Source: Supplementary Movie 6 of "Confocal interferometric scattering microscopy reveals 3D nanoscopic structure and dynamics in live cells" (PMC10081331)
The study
The authors adapt a confocal laser scanning microscope to record, without labels, the interference between light scattered by cell structures and light reflected at the cover glass (445 nm laser), and test what it can follow in live cells.

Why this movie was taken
It belongs to the part on imaging microtubules together with other organelles. It shows the periphery of a live COS-7 cell at 37 °C, with an active focus lock. There is one greyscale panel with no fluorescence overlay; the caption mentions no transfection. Grey level is background-corrected interference contrast: structures may look darker or brighter than the background, and contrast can change or invert with height. The paper names an endoplasmic reticulum (ER) tubular network in this field. For the microtubule work, iodixanol was added to match the medium to the cytoplasm; the caption says only "imaging buffer". About 1 frame per second, 148 frames, no printed clock. Scale bar 5 µm. The bands at the right edge late on are unexplained, possibly from image alignment.

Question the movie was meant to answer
Can ER tubules and microtubules be followed together without labels, and how, if at all, do the tubules move relative to microtubules?

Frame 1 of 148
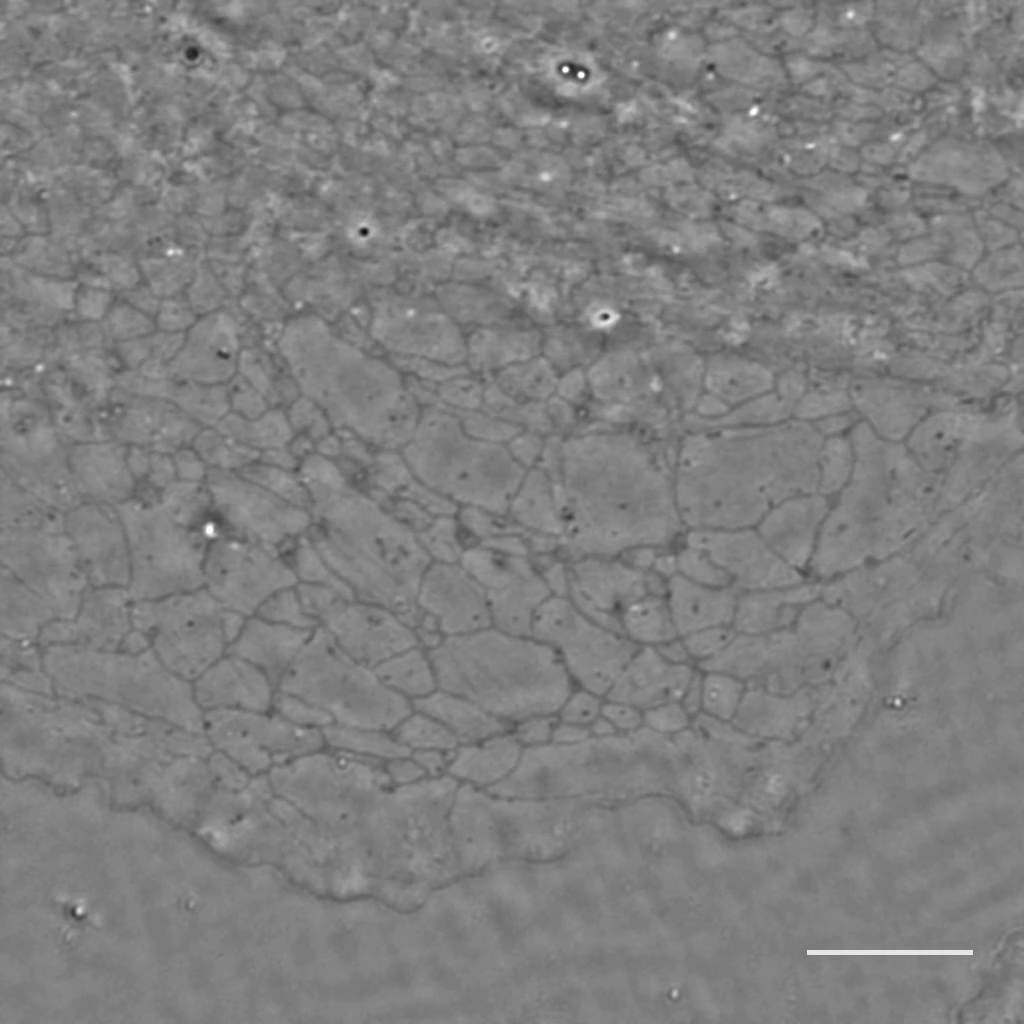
The ER of this COS-7 cell has spread into the thin cell margin as a net of membrane tubules joined at three-way junctions, which enclose polygons of cytoplasm from under 1 to several micrometres wide. In other work, curvature-stabilising proteins such as reticulons shape these tubules, atlastin fuses them at junctions, and microtubules guide their growth, either by motors sliding a tubule along the lattice or by attachment to a growing microtubule tip. Tubules also retract, and polygons close as junctions slide and merge. The recording asks whether unlabelled tubules can be seen doing this beside microtubules.

At the start the network is intact and well spread. Tubules are darker than the cytosol, some junctions are thickened into small nodes, and the meshes become harder to resolve toward the thicker cell interior, where other organelles and probably fibre bundles overlap. The net stops short of the ruffled plasma membrane, leaving a nearly ER-free lamellar rim. Compact dark or bright particles are probably vesicles, lysosomes or lipid droplets, their contrast depending partly on height. A few long, straight lines running across the meshes could be microtubules or tubules stretched along them; one frame cannot separate these, so movement will have to.

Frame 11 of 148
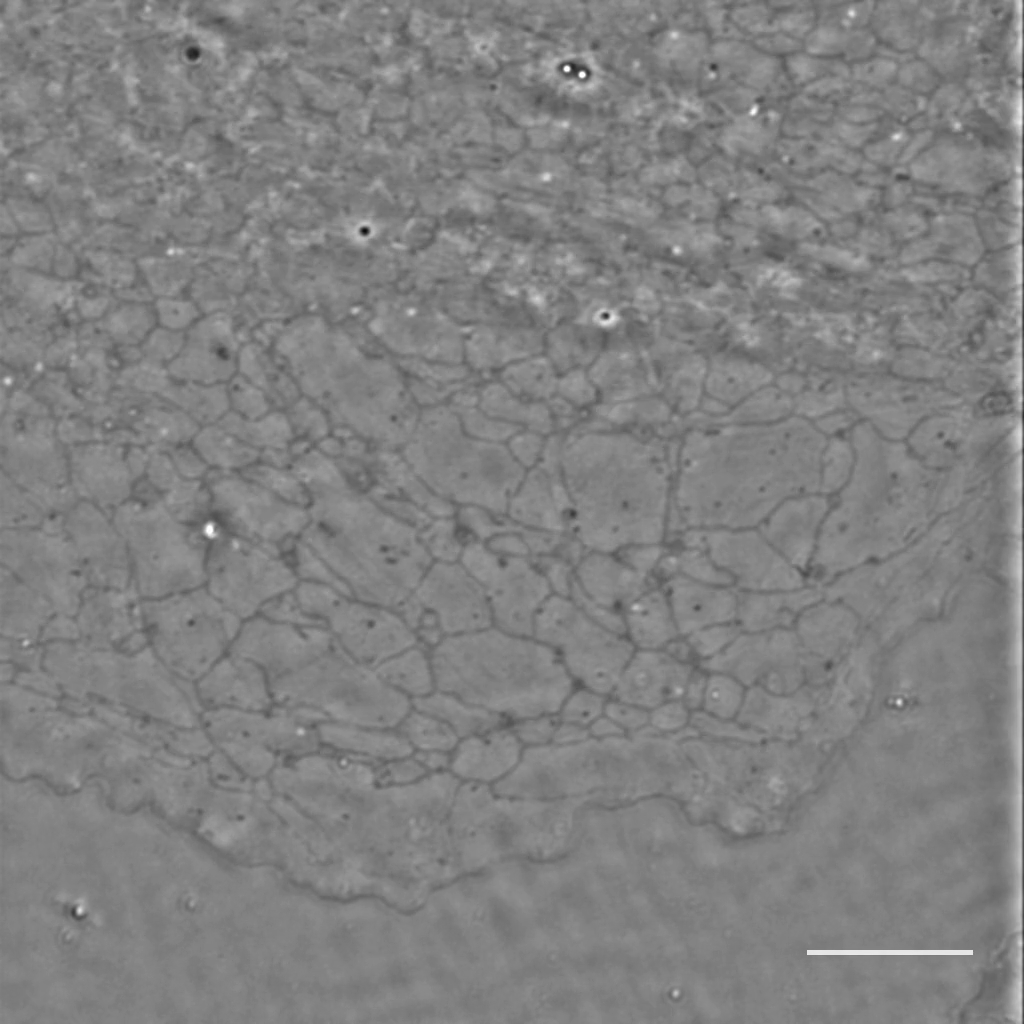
The ER rearranges locally while keeping its overall plan. Over about 10 s most large polygons persist, but the tubules around them bend and shift, as expected of fluid membrane under tension between junctions that are only partly anchored. The clearest change is in the tubule separating the two largest polygons. It starts as one thin, slightly curved strand, then within about 5 s becomes straighter and thicker, and in places looks like two closely spaced strands. A second tubule has probably been drawn alongside it, although a sideways shift of a neighbouring strand would look the same.

Candidate tracks also become apparent. In the central net, two neighbouring large meshes contain very faint, straight, nearly parallel lines that run obliquely toward the margin without joining the surrounding tubules. They hold their positions through these seconds, so they are probably stiff filaments, microtubules or actin bundles, rather than ER, but their identity is a guess without a label. No tubule yet lies on them.

The lamellar edge hardly moves, so whole-cell spreading or retraction does not explain the ER changes; motor pulling and membrane tension are likelier.

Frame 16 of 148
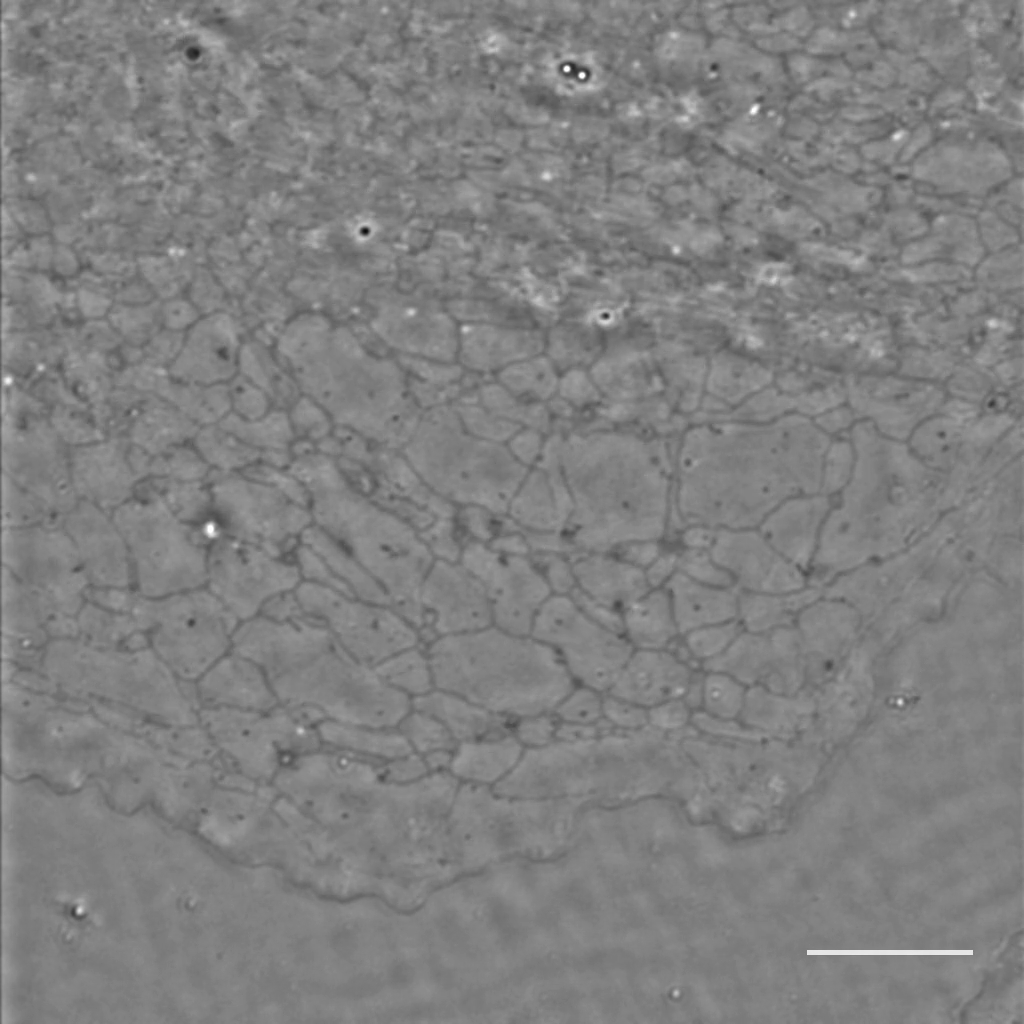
The ER sends a tubule out across a central mesh, a directed movement against an otherwise stable layout. In the oblique central net, a thin straight strand appears across the inner corner of a large polygon at about frame 13. Its margin-side end first slips back along the bounding tubule, and by frame 16 it is free in the cytosol, slightly thickened and pointing toward the margin. A free end is the clearest sign that a tubule is being extended or is letting go of one junction to seek another, rather than just swinging sideways between two. The strand runs parallel to the faint straight lines already present in this mesh, so sliding along a microtubule is plausible, although the filaments are not identified.

The paired strand between the two largest polygons persists, now spreading into a narrow fork at its inner end and running as one thick line below. This favours two tubules lying side by side and partly zipped together, over a single swollen tubule, though fusion cannot be judged at this resolution. Nearer the margin, the rounded mesh widens and becomes more angular, so its bounding tubules have probably been pulled apart.

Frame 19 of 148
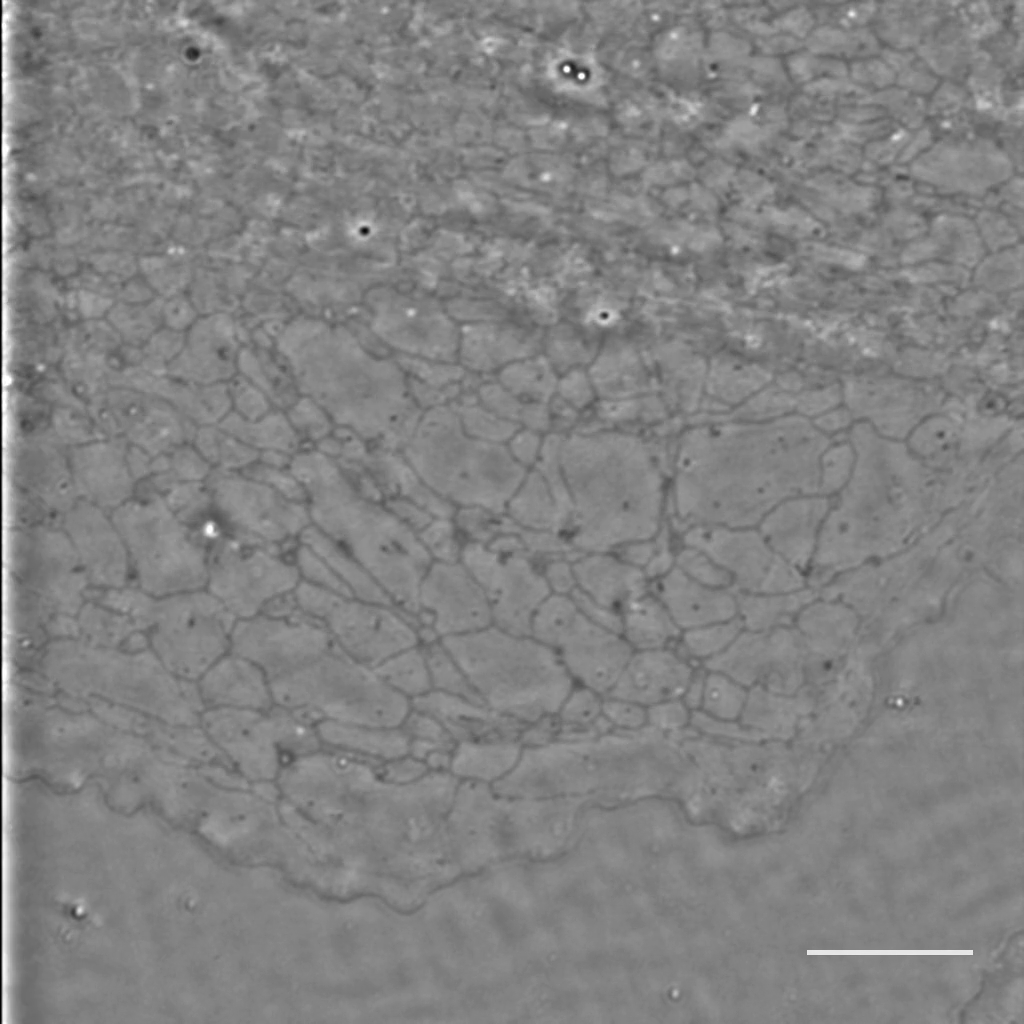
The ER completes a fast, directed tubule extension. The free tip in the central net shoots straight toward the margin, from the middle of one polygon, past a cluster of small junctions and into the next polygon, about 4 µm between frames 16 and 17. Its leading end is thickened, and by frame 19 it has met the tubules on the margin side and looks anchored, dividing that polygon with a taut strand. Fusion at the new contact is likely but not shown.

The path is nearly a straight line, and within the second polygon it falls, to within about 30 nm, on one of the faint lines that were there before the tubule came. This is the best evidence that the tubule followed a pre-existing stiff track, probably a microtubule. A few micrometres in about a second is far faster than microtubules usually grow, so a motor sliding the tubule along an existing filament fits better than a ride on a growing tip. In cultured cells such sliding is the major form of ER movement [PMC7090928]. The motor and the filament's identity remain inferred.

The paired strand between the two largest polygons also changes: its inner fork reaches farther toward the margin, leaving a short, dark stalk, as if partly unzipped. The cell edge stays put.

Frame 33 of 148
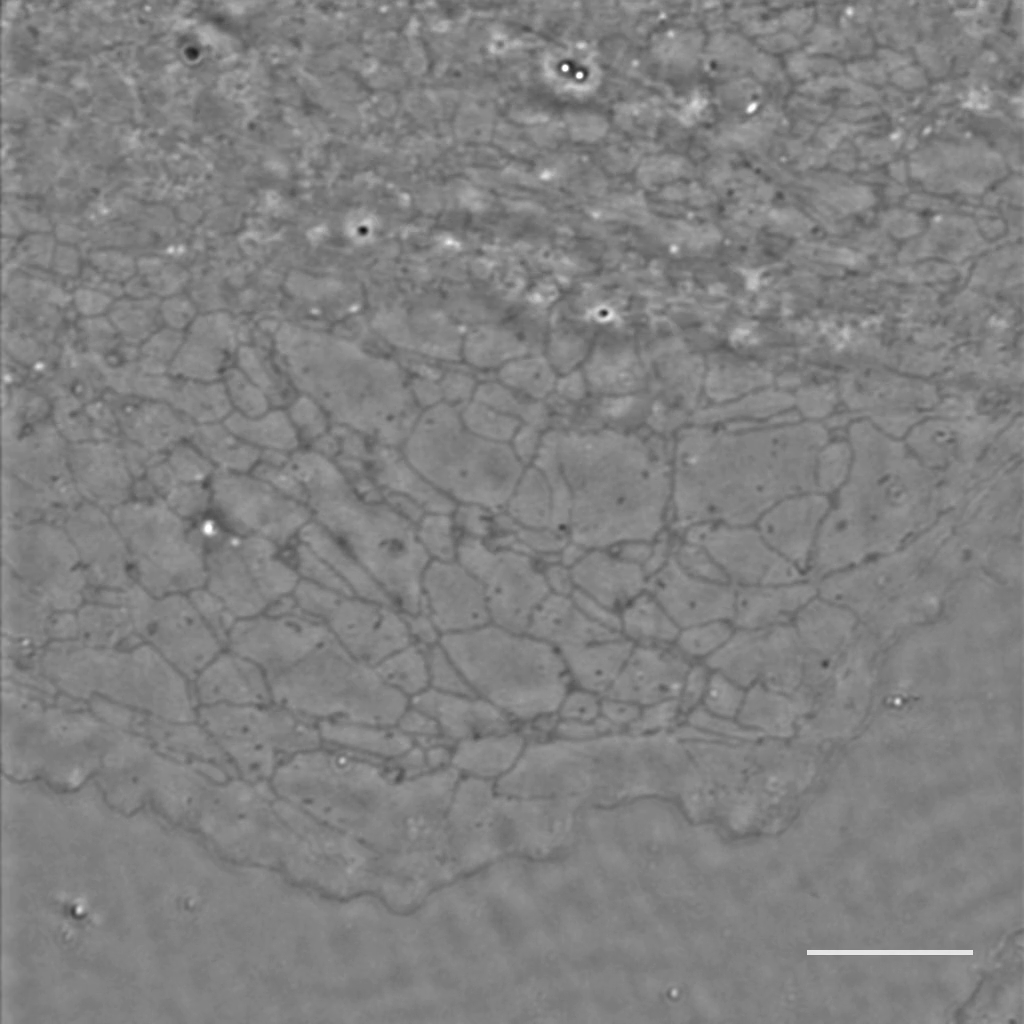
The ER resolves the most strained part of its net while most of the polygons around it hold. Between the two largest polygons, the dark fork and stalk stay visible for roughly the first 10 s, then give way to a single thin, straight tubule. A persistent zipped pair should have stayed thick and continued unzipping should have left two strands, so one tubule has probably slid away, retracted or fused with its neighbour. Drainage of a swollen junction into connected tubules could also explain the thinning, so my earlier preference for two tubules is less secure.

The tubule that shot through the central net stays straight and connected throughout, so it has become part of the scaffold rather than springing back, as expected if its tip has fused or is still held on its track. In the lamellar rim, a straight strand from the outermost meshes lengthens toward the cell edge by about 1.5 µm over some 12 s. This much slower pace would suit a tubule drawn by a growing microtubule tip, or a microtubule itself, though a change in height could add to it.

The cell edge and the compact particles near the thicker cytoplasm barely move, so these are local movements rather than cell drift.

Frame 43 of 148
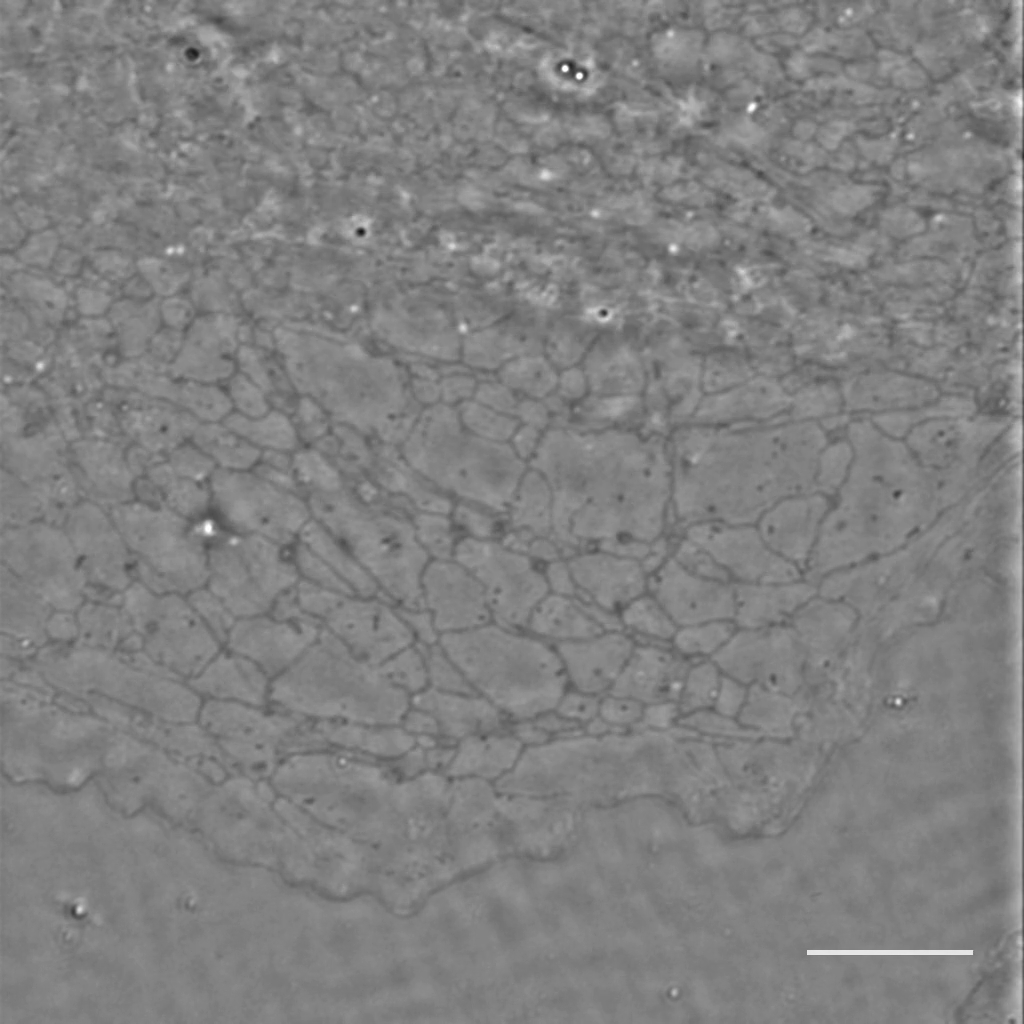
The ER keeps its scaffold but begins to lay tubules side by side. Near the end of these 10 s, a long oblique strand in the central net, on the interior side, thickens over about 4 µm within two or three seconds and looks doubled. Almost at once, a thickening appears on another boundary closer to the margin and spreads along it, leaving two parallel strands. Tubules have probably slid along neighbours that share the same track, although one tubule unzipping into view or shifting in height would look similar.

The single straight tubule between the two largest polygons stays in place, which fits a resolved, lower-tension arrangement better than a pair still unzipping. The tubule that extended through the central net also remains. On the interior side of the neighbouring large polygon, a narrow wedge-shaped mesh is no longer distinct and one bounding strand remains. Its junctions have probably slid together and the two sides merged, which is how ER polygons close in other cells, though one side leaving focus would look similar.

Fine parallel lines near the cell flank persist; they could be microtubules or actin bundles. The lamellar edge holds.

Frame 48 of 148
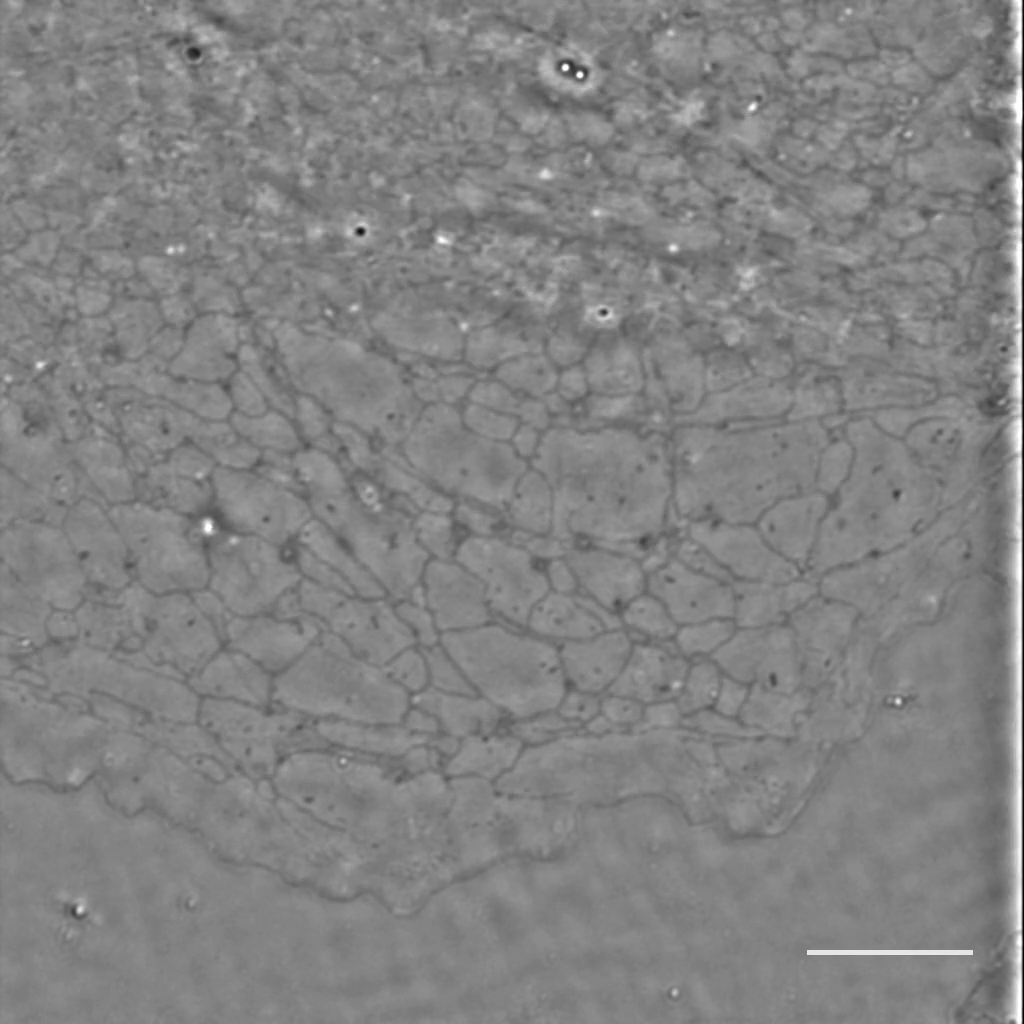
The ER makes small adjustments within a stable framework: over these 5 s, most junctions stay in place and the single tubule between the two largest polygons remains straight. The clearest remodelling is in the central net, where a group of narrow, oblique meshes becomes rounder. Some junctions there have probably slid and relaxed the tubules between them, although tubules crossing at slightly different heights could add to the effect.

Bordering the thicker cytoplasm, the long, nearly straight strand holds its course while short tubules meet it at persistent nodes. That stability fits anchoring along a microtubule, but also a taut ER tubule. A bright compact body becomes visible among the oblique tubules, and another in the thicker cytoplasm; both could be vesicles or lysosomes that arrived or changed height. The strengthening bands at one image border are an alignment artefact, and no ER tip is visibly travelling along a separate filament.

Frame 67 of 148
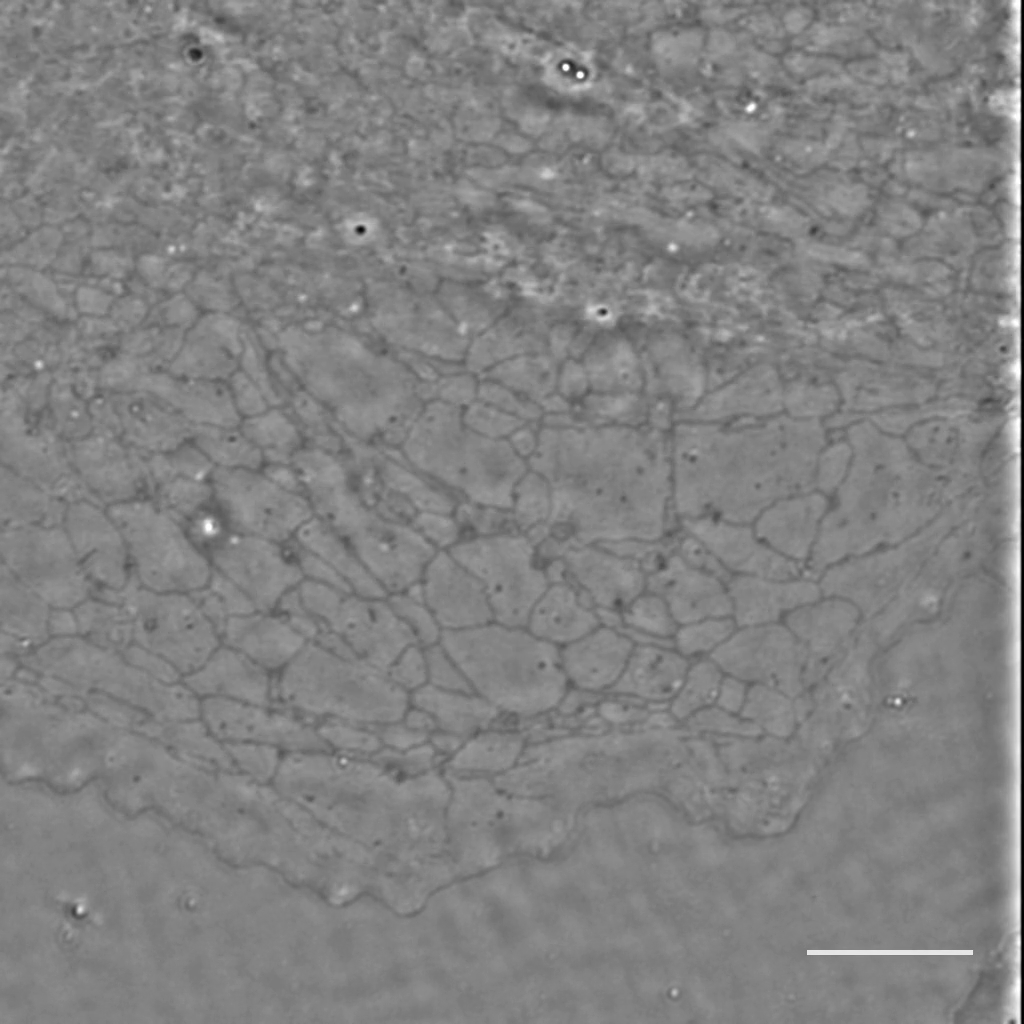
The ER keeps opening and narrowing meshes while most of its scaffold holds. In the central net, a polygon beside the largest rounded mesh becomes distinctly wider and rounder about halfway through these 19 s, then keeps that shape. Its bounding tubules have probably slid or lost a cross-connection, letting membrane tension smooth the outline.

At the border with the thicker cytoplasm, the long mesh above the straight strand loses its clear pointed outline, and the strand runs more level toward the cell flank. This weakens my earlier reading that it holds its course along an anchored track: its outer part is more likely a movable ER tubule, perhaps drawn against a neighbour. The single tubule between the two largest polygons stays straight.

At the very end, a short strand, under 1 µm long, sprouts with a free end from the side of the outermost mesh into the sparsely filled rim. It is probably a tubule starting to extend, in a rim already crossed by a few strands.

